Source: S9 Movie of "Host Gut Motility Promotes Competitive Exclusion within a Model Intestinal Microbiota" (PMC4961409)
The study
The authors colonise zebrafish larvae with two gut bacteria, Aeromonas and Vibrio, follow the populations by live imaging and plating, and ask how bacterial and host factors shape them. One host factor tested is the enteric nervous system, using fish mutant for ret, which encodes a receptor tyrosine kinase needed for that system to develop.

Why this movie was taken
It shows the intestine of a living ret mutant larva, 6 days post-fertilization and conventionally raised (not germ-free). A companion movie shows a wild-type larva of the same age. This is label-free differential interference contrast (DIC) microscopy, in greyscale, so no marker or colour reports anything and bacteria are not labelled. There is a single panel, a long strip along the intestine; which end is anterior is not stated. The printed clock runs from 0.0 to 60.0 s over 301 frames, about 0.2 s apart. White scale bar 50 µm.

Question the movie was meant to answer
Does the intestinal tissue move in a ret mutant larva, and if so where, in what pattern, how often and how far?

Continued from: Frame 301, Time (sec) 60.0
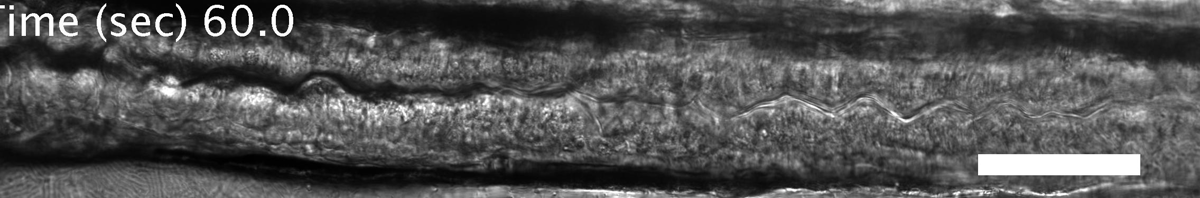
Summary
The larval gut is an epithelial tube wrapped in thin smooth muscle, which enteric neurons normally help coordinate. This ret mutant should have few or no such neurons, yet its wall moves in repeating, travelling cycles. From about 3 s, the epithelium at the open-cleft end slid toward the middle. The push then passed the rounded fold (8-11 s), the central crease (11-13 s), the near zigzag (14-18 s) and the farther folds (to about 24 s). A return movement followed the same path, from the open-cleft end at about 11-13 s to the near zigzag at 20-24 s and the far stretch at 27-30 s. A second cycle began around 29-30 s and its recoil left the far stretch only at about 58 s. A third probably began after 57.6 s. In the clearest stretch the gut shortened and thickened by about 2-3 µm ahead of the front, then lengthened and thinned. Longitudinal muscle shortening in front could do this, but so could a travelling circular squeeze that pushes tissue forward ahead of it and backward behind it. Muscle or interstitial cells may set the pace. Passive transfer through the elastic wall, or a drive outside the field, could contribute.

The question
Yes, the tissue moves, and the movie shows this clearly. A push travels from the open-cleft end toward the zigzag, followed by a return over the same path. It recurs every 27-28 s, roughly two per minute, and its fastest movement advances at about 20 µm/s. Both walls move together. The lining moves forward by roughly 10-13 µm near the open-cleft end and 7-11 µm elsewhere, including the zigzag, then returns most of that distance. The movement therefore fades ahead of the front at each moment, but does not die out along the imaged stretch.

The companion wild-type larva also shows waves, two in the minute about 32 s apart. By the same measure they run at roughly 30-40 µm/s and carry the tissue about 4-7 µm forward, with weaker, less regular return. In wild type, tissue at the folded end moves the opposite way, so the waves diverge from a point inside the field. Other wild-type larvae show such a divide where the bulb meets the intestine (PMC5130169). No divide is visible in the mutant. One larva of each kind, perhaps imaged at different gut positions, cannot establish that losing ret causes these differences. Other ret mutants showed rarer, slower or missing forward waves (PMC5130169), so this fish may retain more rhythm than most. Regularity rests on two complete cycles, anatomical direction is not stated, and focus changes limit distances.

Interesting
1. Around the rounded fold the lining moves farther than its base, and the enterocytes lean forward. Soft mucosa may shear over its muscle, stirring material at the surface. I am fairly confident of the shear there, less of its size; in the near zigzag, lining and base move more nearly together. Fast volumetric imaging of labelled membranes and muscle, with tracer beads in the lumen, would test both.

2. The oblique crease returns at nearly the same place in each cycle (13.0 and 41.2 s). Fixed differences in wall stiffness or muscle arrangement may set where the epithelium buckles. The recurrence is clear, the cause a guess. Long recordings followed by muscle and matrix staining in the same fish could test it.

3. The far lumen rebuckles just before each new push (0-3, 27-31 and 54-58 s). Its tissue is then moving back toward the middle, which makes it the tail of the previous cycle and not a trigger. About one whole wave fits in the imaged stretch. Regular movements at 1-2 cycles per minute that pass tailward with little calcium signal in circular muscle are known in other larvae and may be slow waves (PMC8821699). Calcium imaging of both muscle layers and interstitial cells in ret mutants would show which of them drives this rhythm.

